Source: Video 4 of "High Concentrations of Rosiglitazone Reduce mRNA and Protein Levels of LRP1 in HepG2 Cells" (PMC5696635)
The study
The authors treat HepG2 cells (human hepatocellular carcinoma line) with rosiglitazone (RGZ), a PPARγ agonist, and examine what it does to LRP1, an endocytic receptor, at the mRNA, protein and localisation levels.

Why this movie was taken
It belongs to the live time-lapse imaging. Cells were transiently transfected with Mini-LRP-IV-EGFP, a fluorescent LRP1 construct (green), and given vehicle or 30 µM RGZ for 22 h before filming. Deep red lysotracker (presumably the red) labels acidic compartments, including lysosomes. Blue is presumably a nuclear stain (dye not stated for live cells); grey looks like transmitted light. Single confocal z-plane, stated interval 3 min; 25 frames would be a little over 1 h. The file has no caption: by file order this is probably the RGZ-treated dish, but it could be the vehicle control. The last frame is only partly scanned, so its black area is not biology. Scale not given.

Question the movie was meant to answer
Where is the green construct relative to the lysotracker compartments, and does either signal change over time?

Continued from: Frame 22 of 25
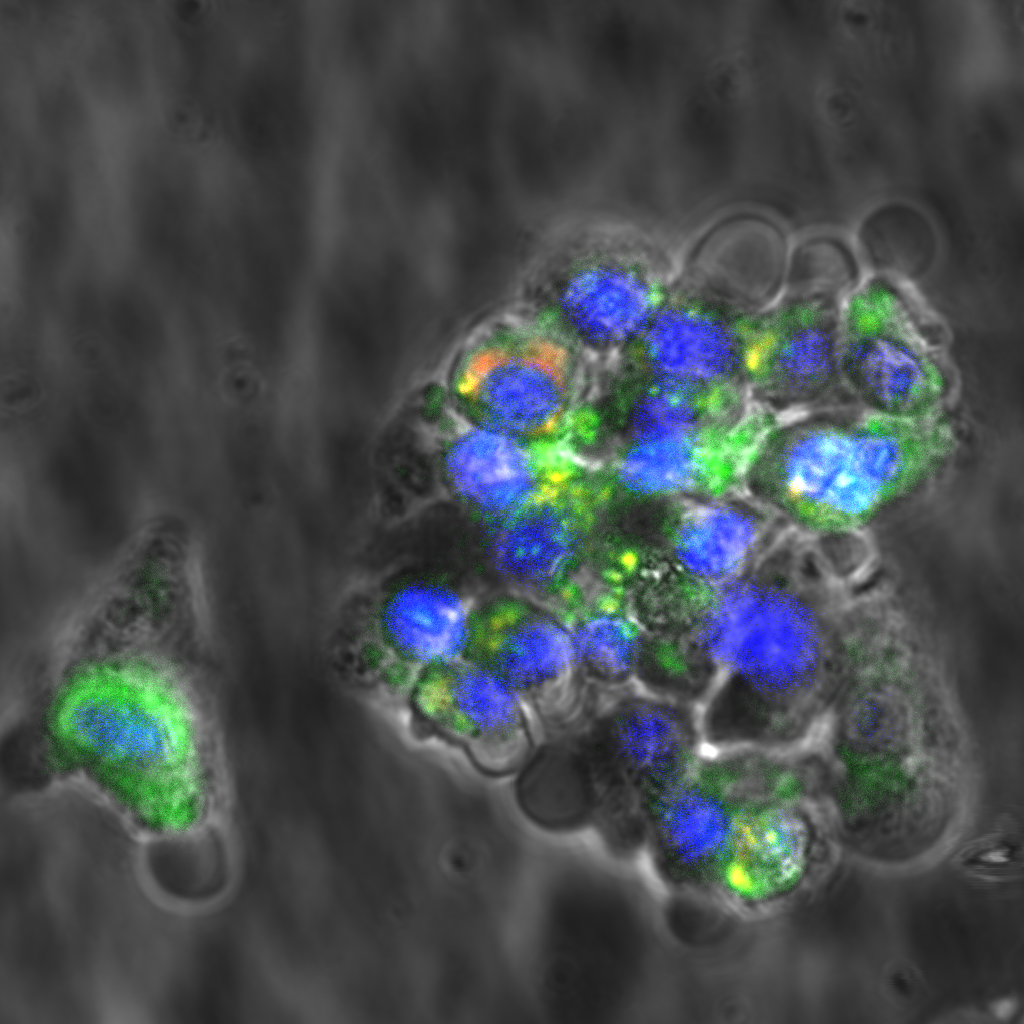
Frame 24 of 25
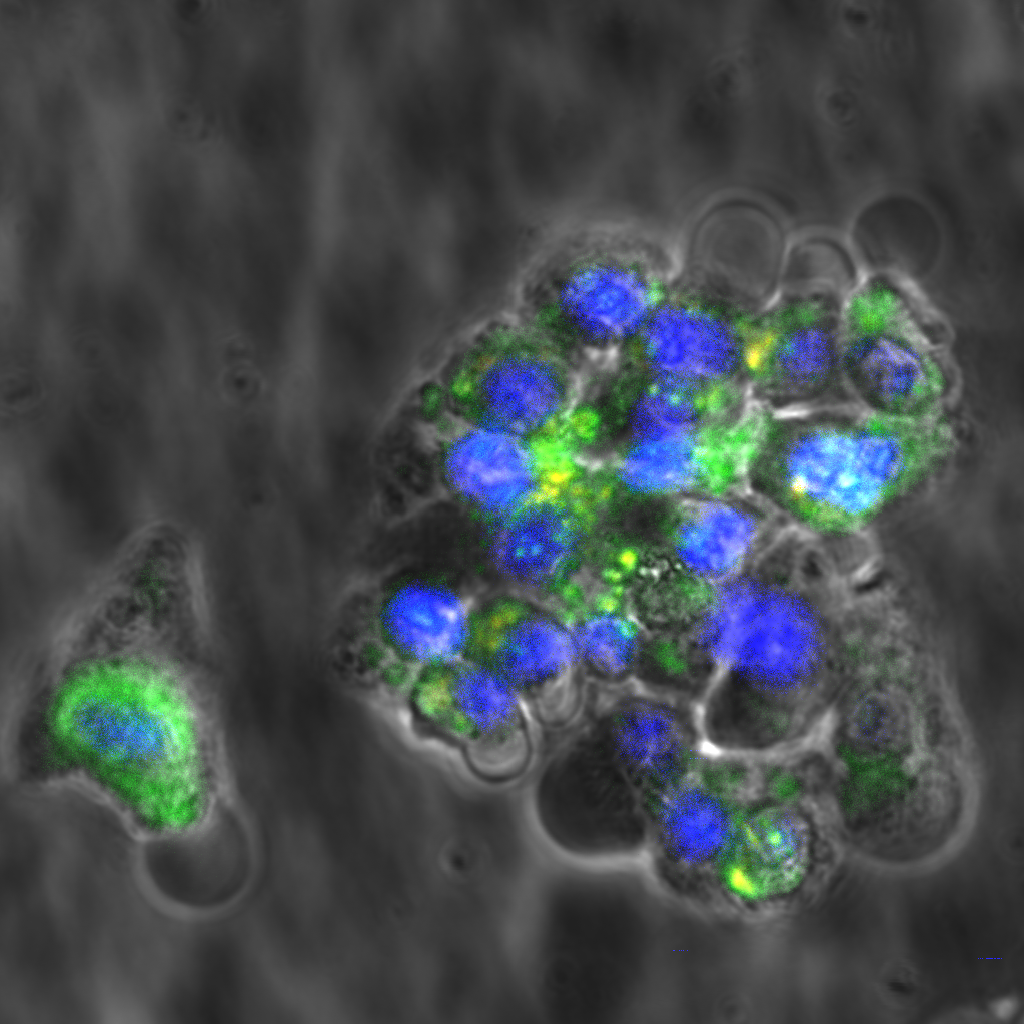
The ring-stained cell has probably lost its membrane seal too. Its perinuclear lysotracker dims only slightly in the first 3 minutes, then almost vanishes in the next 3, while its smooth, rounded margin gives way to a flatter, granular one. Neighbouring cells keep their lysotracker and its own nucleus stays in place, so bleaching or a focal shift, which I had left open for this cell, now fits poorly. Rupture would release leaked dye and collapse acidity together; EGFP-channel granules persist, as bound or membrane-enclosed material would.

A second cell may be following: at the lower margin, the small bleb beneath the double-positive cell disappears in the same step as that cell loses some lysotracker and its edge turns granular, although retraction remains possible. Beside it, another bleb swells sharply into a broad dome.

The isolated cell's bleb also enlarges, but its receptor stays perinuclear, with no visible lysosomal transfer.

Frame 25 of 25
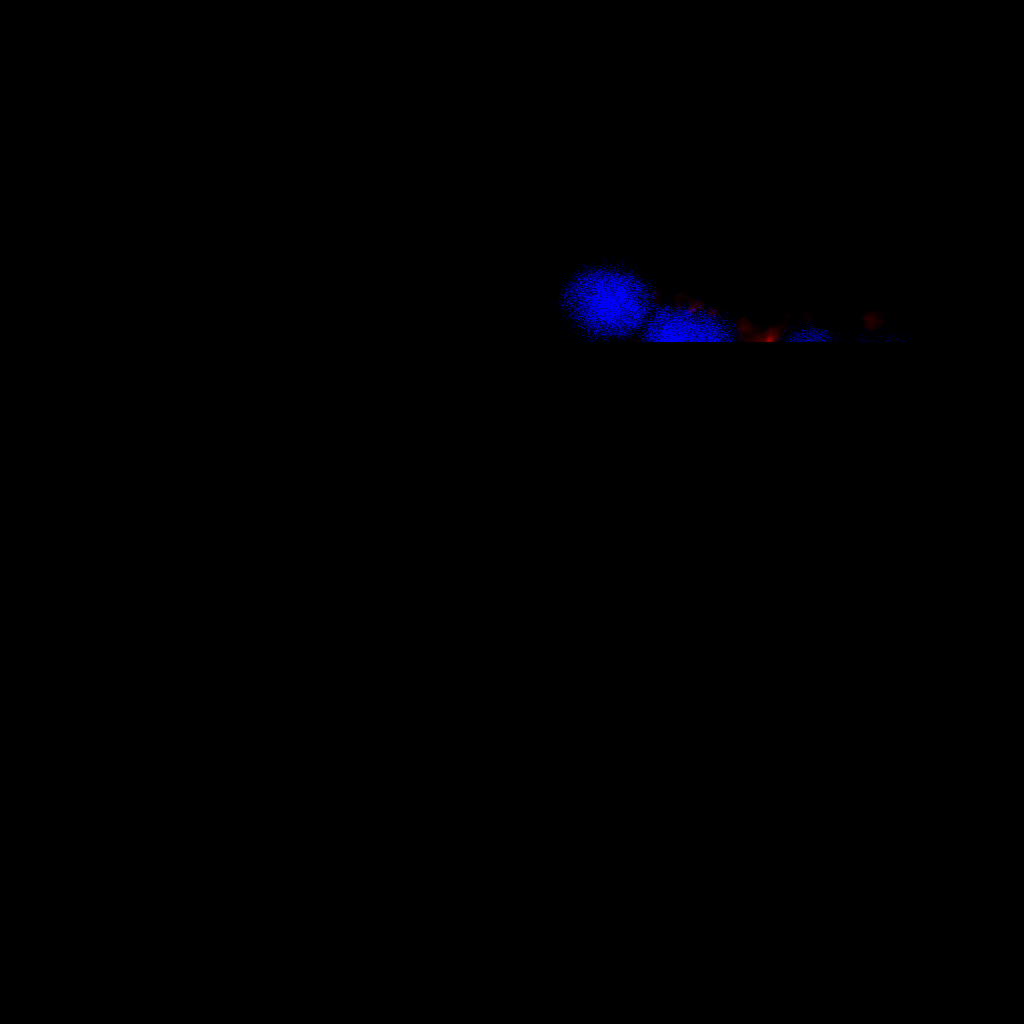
The living state of the island can barely be followed over this last step, because the scan stopped early and shows only the nuclear stain and lysotracker along the upper margin, without EGFP or transmitted light. The probably ruptured cell there keeps its nucleus in place with only a trace of lysotracker beside it, consistent with lost acidity, since DNA-bound dye can outlast a broken membrane. Its neighbours hold more: the double-positive cluster between two nuclei stays labelled, and weak lysotracker appears beside the next nucleus and in the corner cell, where EGFP-channel signal dominated before. This is probably unmasking, not re-acidification, so some vesicles had not lost lysotracker as completely as they seemed to.

Across the movie, the isolated cell's receptor dimmed early but stayed perinuclear with little acidic overlap, while lysotracker faded and cells blebbed. The study's other live field shows the same fading of lysotracker, EGFP-channel gain in apparently untransfected cells, and blebs that persist late in filming. These changes therefore do not distinguish the dishes and may come from imaging or handling; which dish received RGZ is not stated, so no effect can be assigned to it.

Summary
HepG2 cells normally cycle LRP1 between the plasma membrane and endosomes, while ligand goes on to acidic lysosomes. At 0 min, the isolated expressing cell holds its receptor construct in a perinuclear pool, probably ER, Golgi and endosomes, and lysotracker-positive vesicles are abundant across the island. Island lysotracker brightens over the first 9 min. By 18 min it is falling relative to EGFP-channel signal, the isolated cell's receptor has dimmed to about half, and blebs have formed along the upper margin. Between about 18 and 36 min, receptor-bearing cytoplasm withdraws from the tip of the isolated cell's process while the outline stays, leaving a receptor-poor bleb. By 45 min, the largest bleb on the island is a tall dome, suggesting that the cortex no longer restrains the membrane. At 57 to 60 min this dome fades in place, probably through rupture, while blebs elsewhere enlarge. The ring-stained cell abruptly loses lysotracker by 69 min, and probably its membrane seal too. The partial scan at 72 min still shows some labelled vesicles, so acidic compartments have not all been lost. Membrane traffic was therefore filmed in increasingly stressed cells, with light, handling or treatment as possible causes.

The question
The movie answers this partly. In the isolated cell, the construct stays mostly perinuclear and outside lysotracker compartments; the few double-positive edge vesicles at frame 1 largely disappear by frame 7. The small expressing region and bright marginal cell start with more overlap, but one plane cannot separate co-residence from proximity. That overlap ends as lysotracker fades, by frame 7 in the bright cell and over most of the movie in the small region, where EGFP stays nearly constant. Both signals change. Island lysotracker rises to about frame 4, then falls by more than four fifths by frame 22, partly in steps shared by separate cells. EGFP-channel signal rises in island vesicles, roughly halves in the isolated cell by frame 7 and then levels off, and falls in both marginal expressing cells; early focal shift probably contributes. Because apparently untransfected cells also gain EGFP-channel signal, this does not show receptor delivery. Frame 25 lacks EGFP. The study's other live field repeats the lysotracker loss and EGFP-channel gain, so these are not specific to one dish; the treatment of each is not stated, so an RGZ effect cannot be judged.

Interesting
First, vesicles in apparently untransfected cells exchange lysotracker for EGFP-channel signal (frames 1 to 22), here and in the other live field. Dye photoconversion is a strong candidate, since LysoTracker Red is known to turn green under light [cited in PMC11543600]; rising lysosomal pH or autofluorescence may contribute. I am confident of the pattern, not the cause. Untransfected cells with and without lysotracker, spectral imaging and a ratiometric pH probe would separate these.

Second, blebs swell for tens of minutes without visible retraction, and one fades in place (frames 7 to 22), whereas ordinary blebs retract over 1 to 2 minutes [PMC4632591]. This suggests failed cortical repair or volume control ending in necrotic-type rupture. Sustained swelling is clear; death is probable. A rounded cell in the other live field also keeps large blebs, so treatment alone need not explain them. A permeability dye, an actin reporter and unfilmed or low-light fields, with vehicle and RGZ, would test this.

Third, the ring-stained cell carries smooth, perinuclear lysotracker before losing it suddenly by frame 24. Lysosomes may have leaked before the plasma membrane failed, or fused into swollen bodies. My confidence is low to moderate. Galectin-3 puncta, trapped dextran and a permeability dye, imaged in z-stacks, would establish the order.

